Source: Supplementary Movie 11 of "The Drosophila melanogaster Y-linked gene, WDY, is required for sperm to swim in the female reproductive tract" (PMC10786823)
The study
The authors made CRISPR mutants of WDY, mated mutant or control males to wild-type (Canton S) females, and compared the sperm in several regions of the male and female reproductive tracts.

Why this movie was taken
It is the control for the uterus. Sperm come from a control male (which control line is not stated) and carry Protamine-GFP, which labels sperm heads only; tails are not labelled. The female tract was dissected 1 h after the start of mating and mounted in PBS with spacers so that the coverslip did not compress it. Single panel, fluorescence shown in grey, screen-recorded from the microscope preview and converted to a constant 60 frames per second, so many frames are repeats. The paper notes that the mating plug and cuticle autofluoresce strongly, so not all bright signal is sperm. No clock or scale bar is visible in the frames supplied.

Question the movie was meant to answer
Do the heads of control sperm change position within the uterus, and if so how?

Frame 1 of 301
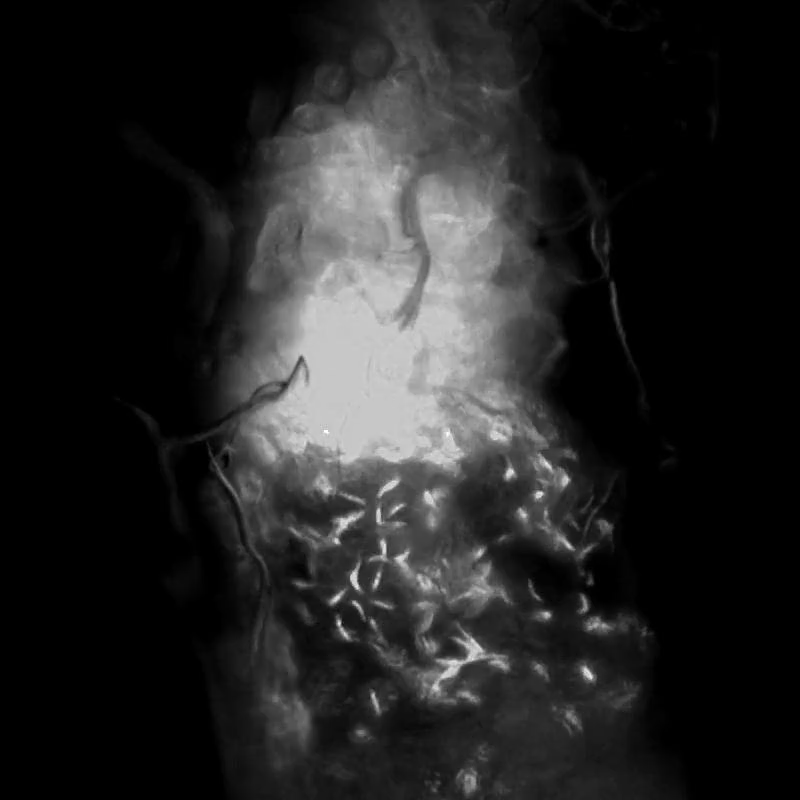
The uterus of a recently mated female is holding a control male's ejaculate: scattered sperm heads lie beside a dense, saturated mass. Protamine packs sperm DNA in place of histones, so Protamine-GFP marks each nucleus, seen here as a short, slightly curved sliver. The tail, nearly 2 mm long in this species, is unlabelled, so each sliver is the tip of a far longer cell that must be folded or coiled to fit the uterus.

Dynein motors bend the tail's axoneme, and its waves drive the head. From other work, sperm leave the uterus for the seminal receptacle and paired spermathecae, helped by seminal proteins and contractions of the female tract. An hour after mating began, storage is normally well under way, so these sperm are probably ones still unstored. The movie sets the normal pattern of head movement against which WDY mutants can be judged.

The heads point in many directions, some singly and some overlapping in clusters, with no shared alignment toward an exit. The saturated mass is probably autofluorescent mating plug, and could hide heads within it. The thin branching tubes at the edges are probably tracheae, useful as landmarks for telling sperm motion from tissue movement. One frame cannot show motility.

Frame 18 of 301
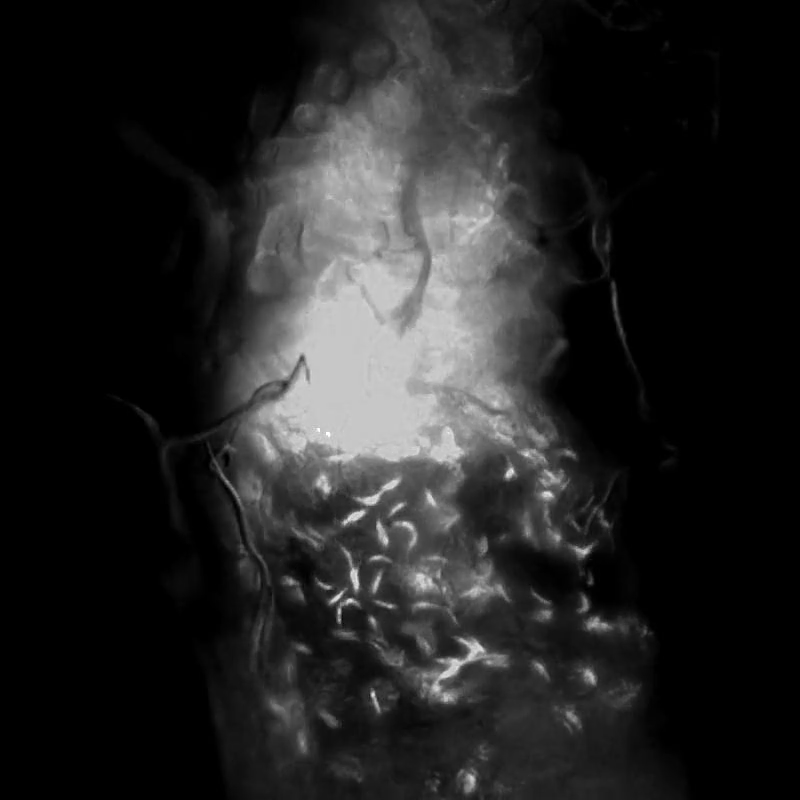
Some of the sperm are motile: over roughly 0.3 s of playback, heads in the open lumen just below the presumed plug slide and reorient, while the branching tubes beside the tract hardly move. The clearest case is a pair of upright heads lying in line, which approach from opposite directions, overlap and start to pass along the same path. A contraction of the uterus would carry neighbours together, so each head is probably moved by its own beating tail. A strongly curved profile appears among these heads partway through as a crosswise sliver and a descending one run together, so it is more likely two heads meeting on a curved path than one nucleus bending.

Other heads, including the overlapping branched cluster and a lone straight head farther from the plug, hold nearly the same place and angle. They may be immotile, or held by tangled tails that still beat unseen. The tissue haze also changes, so a small focus shift could account for some heads appearing or fading. No shared drift toward an exit is visible.

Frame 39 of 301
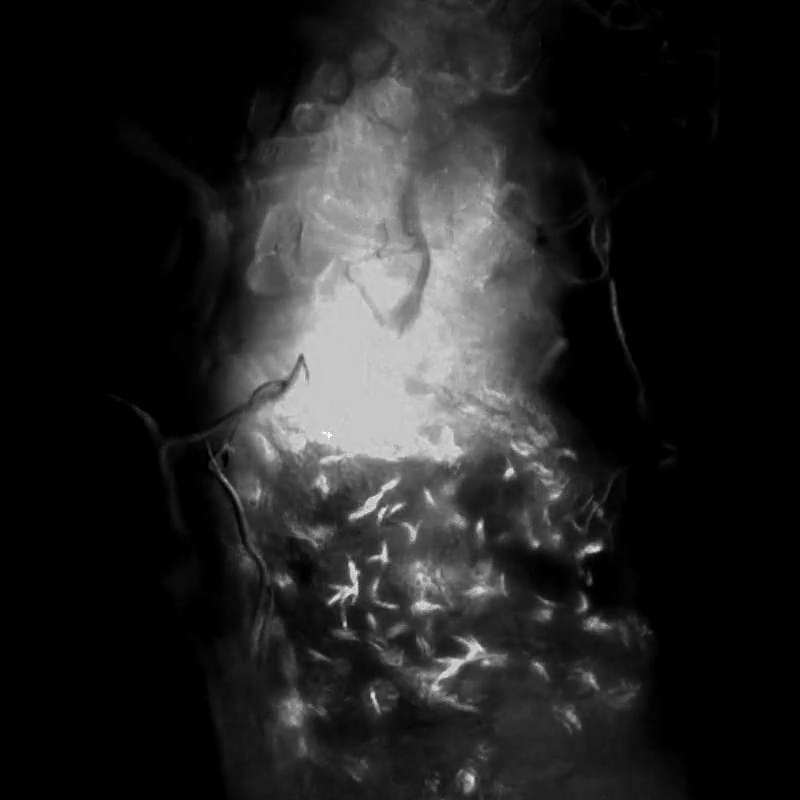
The motile sperm keep sliding along their own length: over about 0.35 s of playback, heads near the presumed plug pass, meet and regroup, while the surrounding tubes stay almost still. The two upright heads that had overlapped separate on opposite sides, having moved past each other. The one heading away from the plug travels roughly a head length to a small arched head that has not moved, and the two form a T. Closer to the plug, two separate heads draw together into one streak, and farther out a loose group tightens. Opposite movements on one path rule out a shared push from a uterine contraction.

The curved profile holds its arc for most of the interval, then becomes a brief Y and shortens, as expected if two heads are sliding past each other.

The branched cluster and lone straight head still hold their places. In other work, fly sperm in the uterus and seminal receptacle swim tail first, with the head trailing in all but two of 222 sperm (PMC3098850), so a sliding head here is probably being towed.

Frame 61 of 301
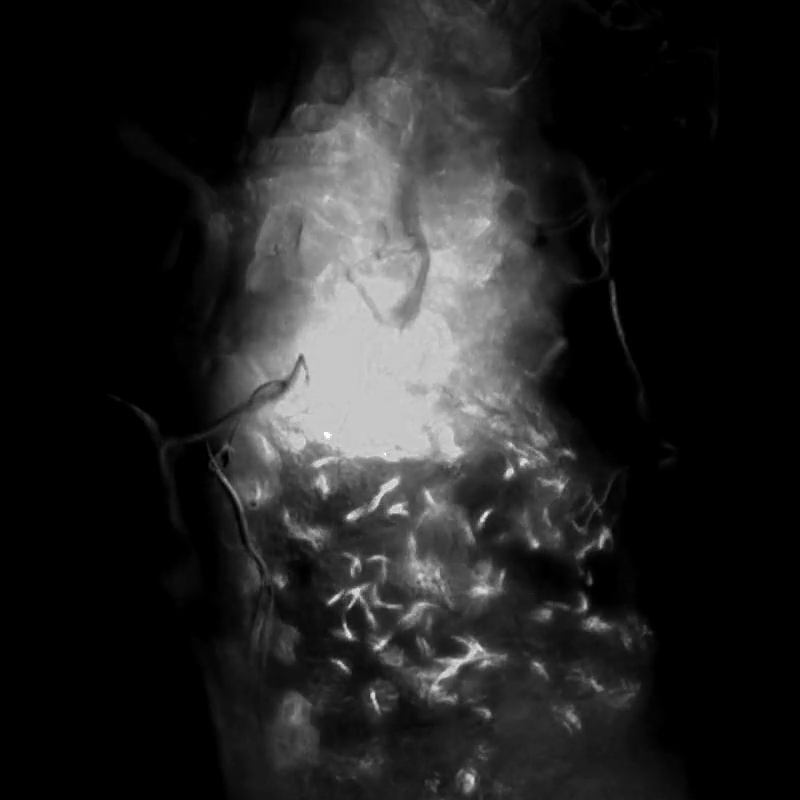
The sperm are still sliding within a crowded space, and one tight group is now loosening. Beside it, the head that made the T slides under or over the arched head to its far side, so the T becomes an arch while the arched head itself stays put. On the small cluster, an upright head foreshortens, closes briefly into a small ring, then opens into a hook clear of its neighbours, and the heads below it splay apart. Such different paths within a head length fit separate tails moving each nucleus better than a shared push from the uterine wall. The ring and hook could be one head bending or tilting through focus, but two heads crossing would give the same outlines.

Farther from the plug, a short head glides away from it by about a head length, lengthwise along a smooth line. Nearer the plug, a pair of small heads merges into one compact patch. The large branched cluster and the lone straight head remain in place, so motility is still uneven. A faint dome-like outline and patches of tissue haze also change, so tissue or focus is shifting slightly too. The heads move without net travel toward storage.

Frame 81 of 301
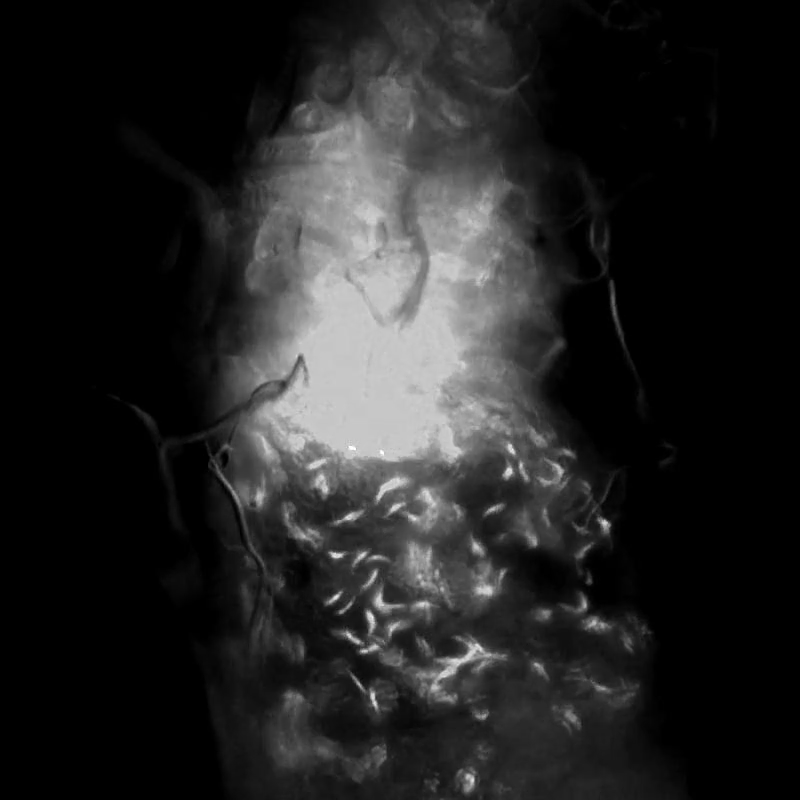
The sperm are sorting locally: the tight star of heads that had begun to loosen comes apart, and several of its members lie as separate, roughly parallel slivers. Most of this separation is over by about two-thirds of the interval, and the spacing then largely holds. The hook flattens into short, separate arcs, so it may have been overlapping heads at least in part, which weakens the case for one bent nucleus. The parallel heads could belong to sperm whose tails run together in a bundle, but the unlabelled tails leave that a guess.

Nearer the plug, the streak formed earlier by two heads splits again, so that pairing was temporary contact rather than attachment. Farther out, a short head slides along its own axis toward the lone straight head, as expected if its tail is driving it lengthwise. The large branched cluster still keeps its place. The dome outline fades and hazy tissue spreads, so some focus or tissue shift continues, but it cannot explain such different head paths.

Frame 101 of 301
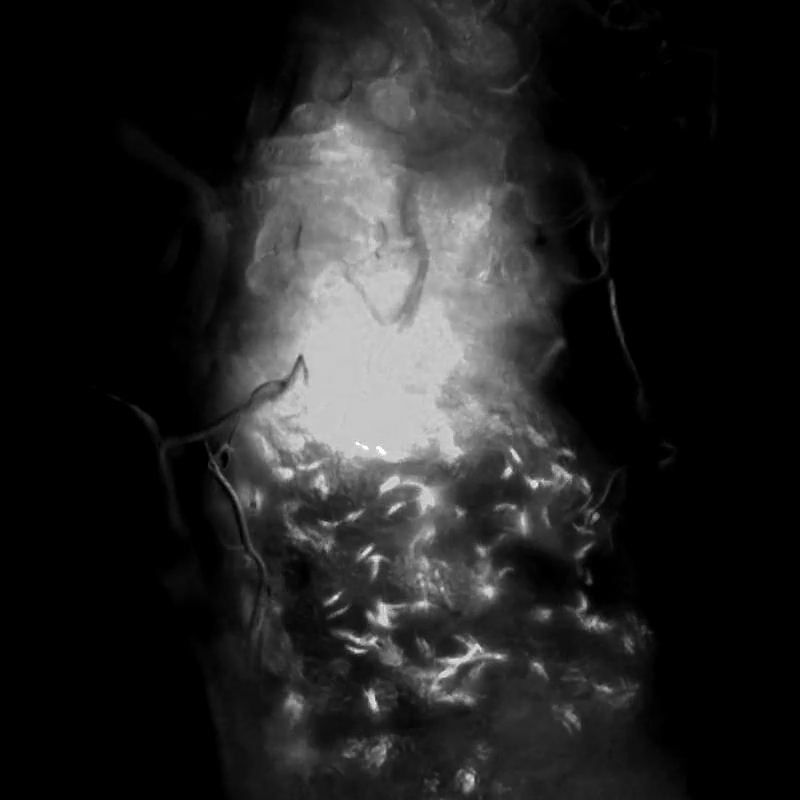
The sperm separated by the last loosening are being drawn together again, so clustering here looks like heads crossing on their way past one another. In the former star, an upright head bows into an arc, then slides toward the junction beside it and ends in a compact, roughly triangular patch. Nearer the plug, another upright head slides lengthwise toward the plug until it reaches the fixed arched head, making a hook and then a T. Two parallel heads nearby barely move, so whatever drives this acts on individual sperm, most likely their own tails.

The lone straight head is joined by the short head that has been gliding toward it. The two first make a narrow V, then overlap in a stubby upright form. The lone head itself keeps its place, so its shortening is an overlap and gives no evidence that it is motile.

Near the plug, a thick head extends into an arch above a hazy, newly sinuous strand, perhaps heads coming into focus. The branched cluster and tracheae stay put, with no net travel toward storage.

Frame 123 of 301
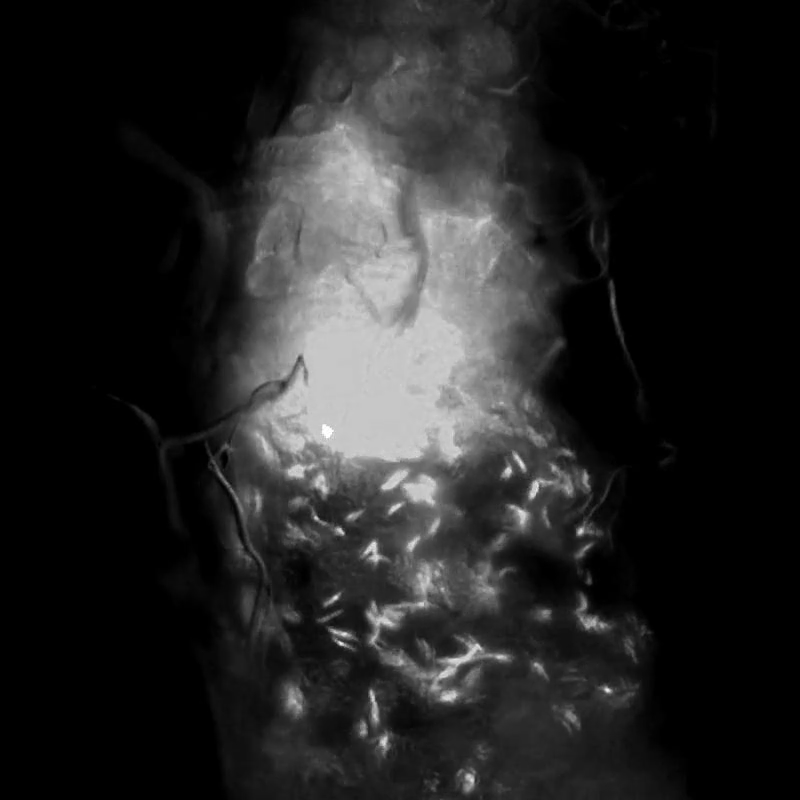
The sperm keep sliding through one another's positions, and the junction that had just become a compact patch opens again. By the end it is a ragged, branching group with a strand trailing away from the plug, while the two slivers below it move to a new angle and the parallel pair above them barely turns. Higher up, the upright head of the T carries on toward the plug, crossing the arched head and closing with a slanting sliver into a narrow tent. The arch does not follow, so the T was a crossing rather than an attachment. Such different movements among close neighbours are best explained by each nucleus being moved by its own tail, not by a wall contraction.

The stubby form lengthens again into a slender upright sliver, and another head appears beyond it. Its plug-side end hardly moves, so overlapping heads parting explains this better than one nucleus tilting. Near the plug, the arch of heads breaks into a separate thick head and a denser patch, so it was probably several heads touching.

The star-like group farther across blurs, and tissue above the plug changes, so focus or tissue is shifting too. The large branched cluster stays, with no shared travel toward storage.

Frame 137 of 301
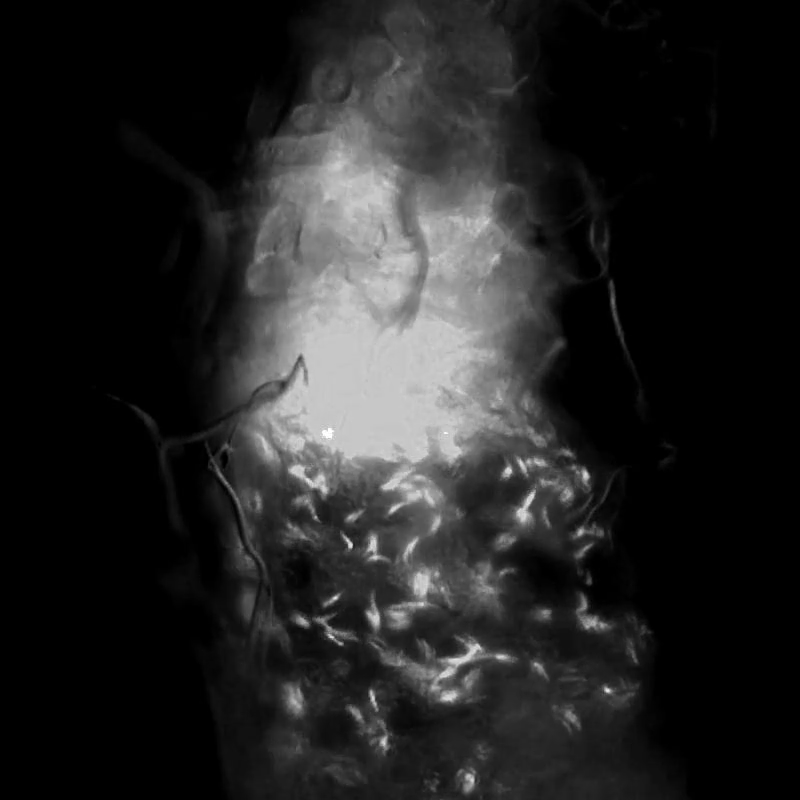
The sperm near the plug are fanning out of contact. The dense patch there opens into several nested, curved slivers, supporting the earlier reading that it was a stack of heads rather than one object. Their shared curvature suggests neighbouring sperm following the same bend, perhaps along coiled tails, but that is a guess.

Elsewhere contacts are exchanged. In the ragged group, one head pulls clear as an upright spindle, leaving a blurred group beside it, while one of the long-steady parallel heads swings down to join the two slivers below it in a branching figure. Across the lumen, a short head lengthens and slants until it meets the cluster below, probably by tilting into the focal plane as well as sliding. Gains and losses of contact this close together again favour individual tail forces.

The changes come in two abrupt steps between repeated images, so beat frequency cannot be read. The large branched cluster and tracheae hold, and the tissue haze again shifts slightly.

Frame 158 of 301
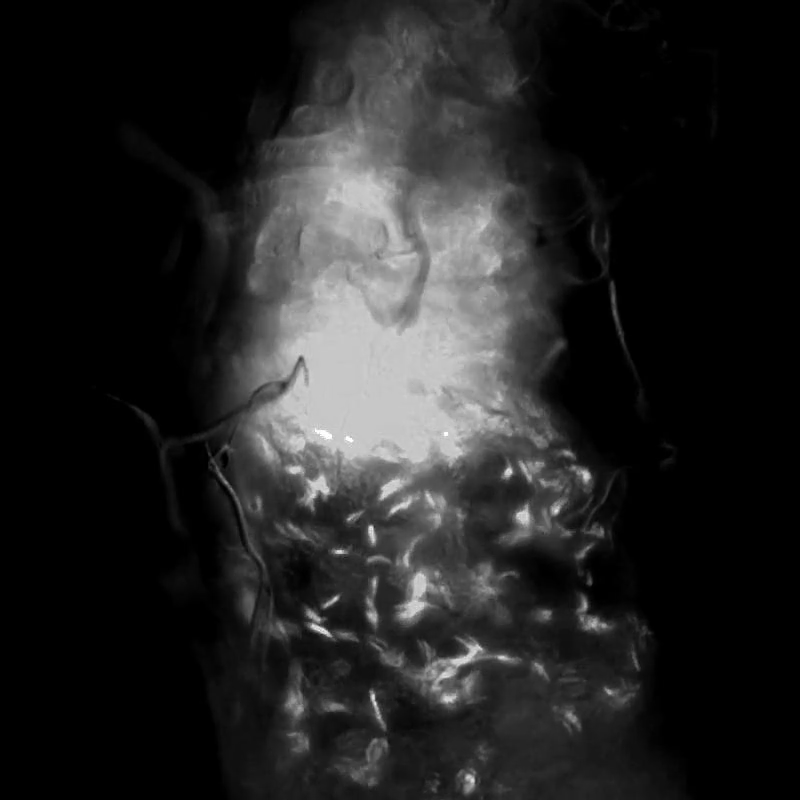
Individual sperm heads are sliding along curved paths while the groups around them come apart. The clearest case is a small head below the plug, which rounds a hairpin: it bows into a crescent at the bend, then emerges lying crosswise and moving toward the tract's edge, having covered about one head length. Because the nucleus turns as its position advances along a smooth curve, it is probably being led round by its tail rather than pivoting in place. Beside it, an upright head that had crossed the arched head draws clear of it toward the plug, while the arch stays.

The nested slivers near the plug straighten and spread, and the branching figure opens into nearly parallel heads. Elsewhere contact is gained: the thick patch joins the stack beneath it into one comma-shaped mass. A slanting head across the lumen slides into the group below it and foreshortens to a compact spot, partly perhaps by tilting.

Tissue above the plug sharpens, so focus is shifting slightly, but the large branched cluster and tracheae hold, and no shared travel toward storage appears.

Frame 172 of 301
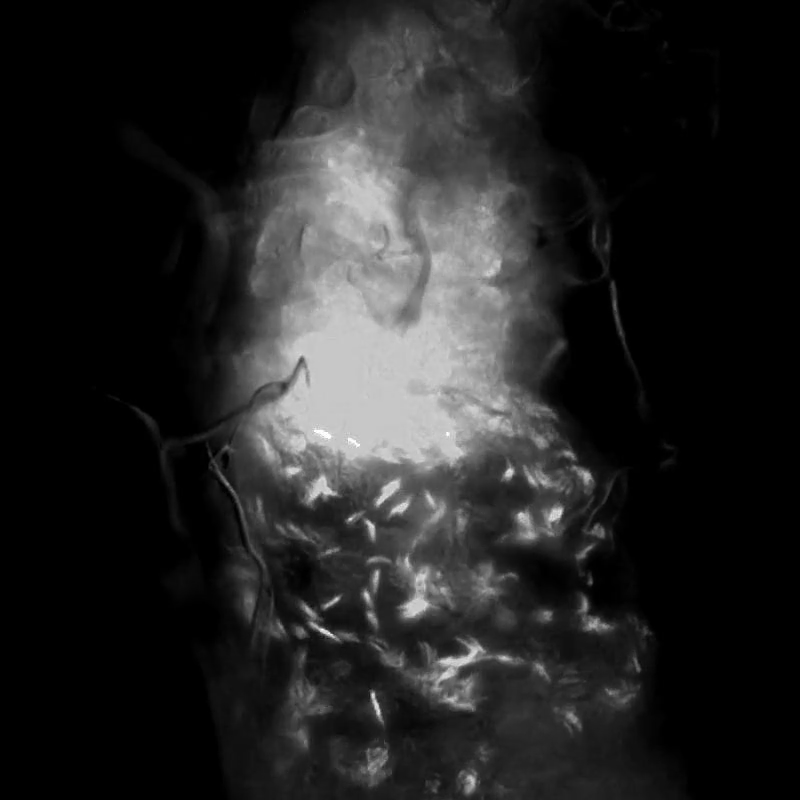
The sperm keep sliding over this roughly 0.2 s of playback, which is short enough that each covers only about half a head length. The small head that rounded the hairpin dims as it moves on lengthwise toward the tract's edge and begins to slant, so it is probably dipping slightly out of the focal plane along its path. Below the arched head, a second upright head advances toward the plug and narrows its gap to the arch, which does not move. The upright head already beyond the arch leans over. Movement in these different directions among neighbours still points to individual tails.

The comma-shaped mass hollows and breaks up in its upper part while its base stays bright, so it was probably a temporary overlap of several heads. Across the lumen, a second head brightens gradually beside a compact bright one, either rising into focus or turning flat to it. Deeper in the uterus, a ring-like profile collapses into a patch.

The branched cluster keeps its place, though its lower part fades, and haze above the plug thins, so focus or tissue shift explains some of these brightness changes. No sperm visibly advances toward storage.

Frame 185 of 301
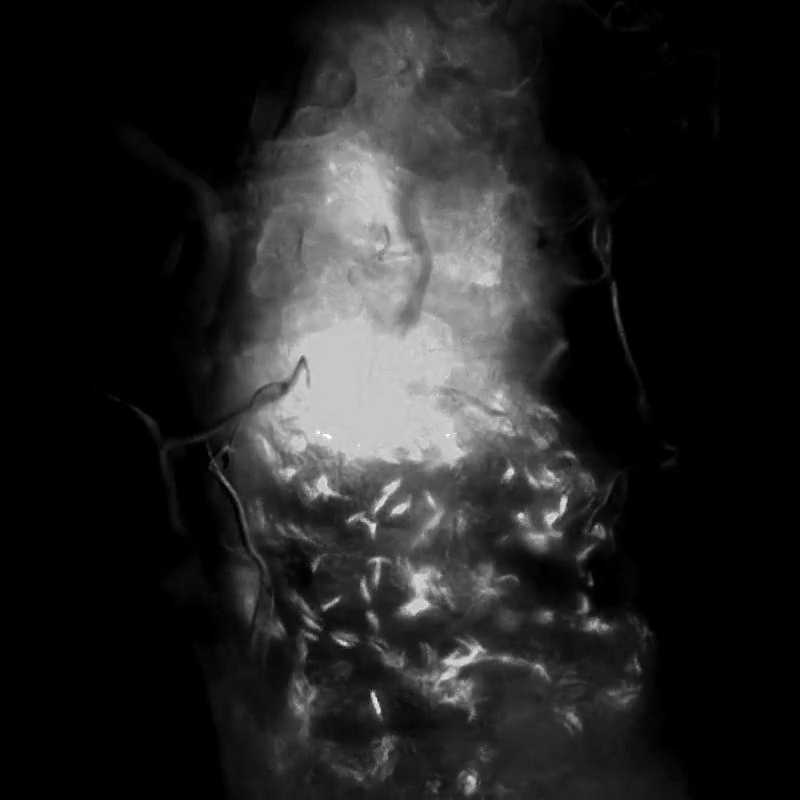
The sperm are meeting and parting again, mostly by sliding along their own length. Below the plug, an upright head moving toward the plug closes the small gap to the fixed arched head, making a T as an earlier head did. A head advancing lengthwise toward a stationary neighbour fits force from its own tail, and a second head taking the same route suggests that the route itself, perhaps a bundle of tails, guides them. Nearby, two small heads join into a branching figure. The faint head that had been moving toward the tract's edge turns steeply away from the plug as it enters a second bend in its path.

Across the lumen, the compact bright head lengthens steadily into a slender slanting one, so its earlier compactness was probably a nucleus tilted out of the focal plane. Toward the tract's edge, a long streak shortens late into separate, roughly parallel slivers, as expected of heads passing end to end.

The branched cluster and tracheae hold. The plug's glow and nearby haze shift, so slight focus change continues. Still no sperm advances visibly toward storage.

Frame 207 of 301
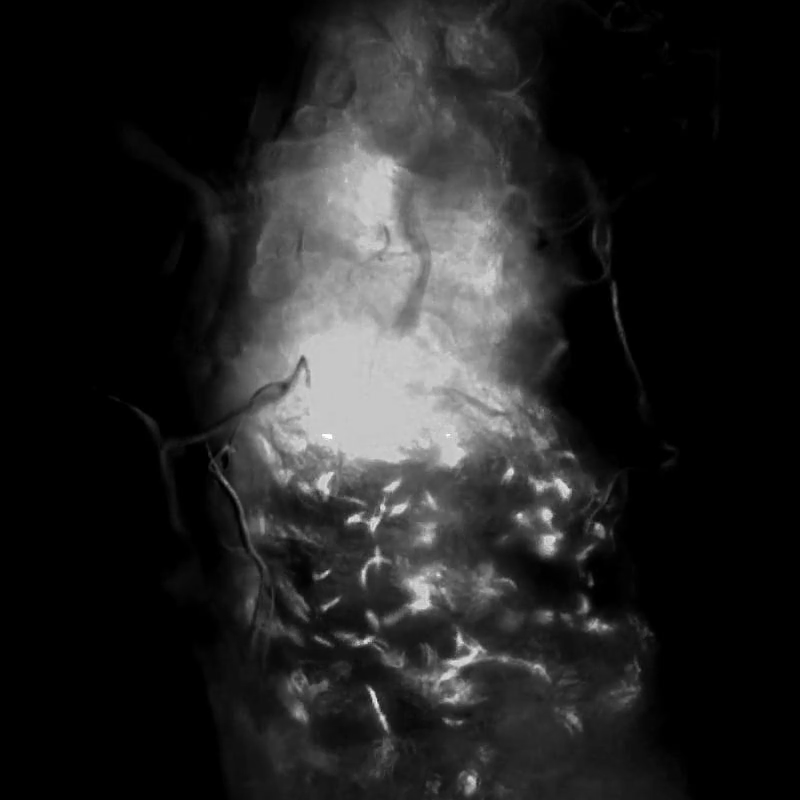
A sperm head slides out of the long-steady branched cluster, so the cluster includes or overlies at least one motile cell. An upper arm opens into a triangular loop, then into a Y as the emerging head turns upright, while the core of the cluster and the long strand beside it barely move. Whether that head was tangled there or was only passing through cannot be seen.

In the T, the upright head continues toward the plug until its tip shows beyond the arch. It has passed over or under its neighbour, so the T was never an attachment. A curved sliver beside it slides the same way up to the arch. The faint head nearer the tract's edge rounds a second tight bend, changing from steep to slanting as it heads back across the lumen, again as if led by its tail.

The lone straight head lengthens abruptly late. A fainter head had appeared just beyond its far end, so two heads lying end to end is the likelier cause. Across the lumen, a slender head shrinks to a spot, probably by tilting. The tracheae hold, and no shared travel toward storage appears.

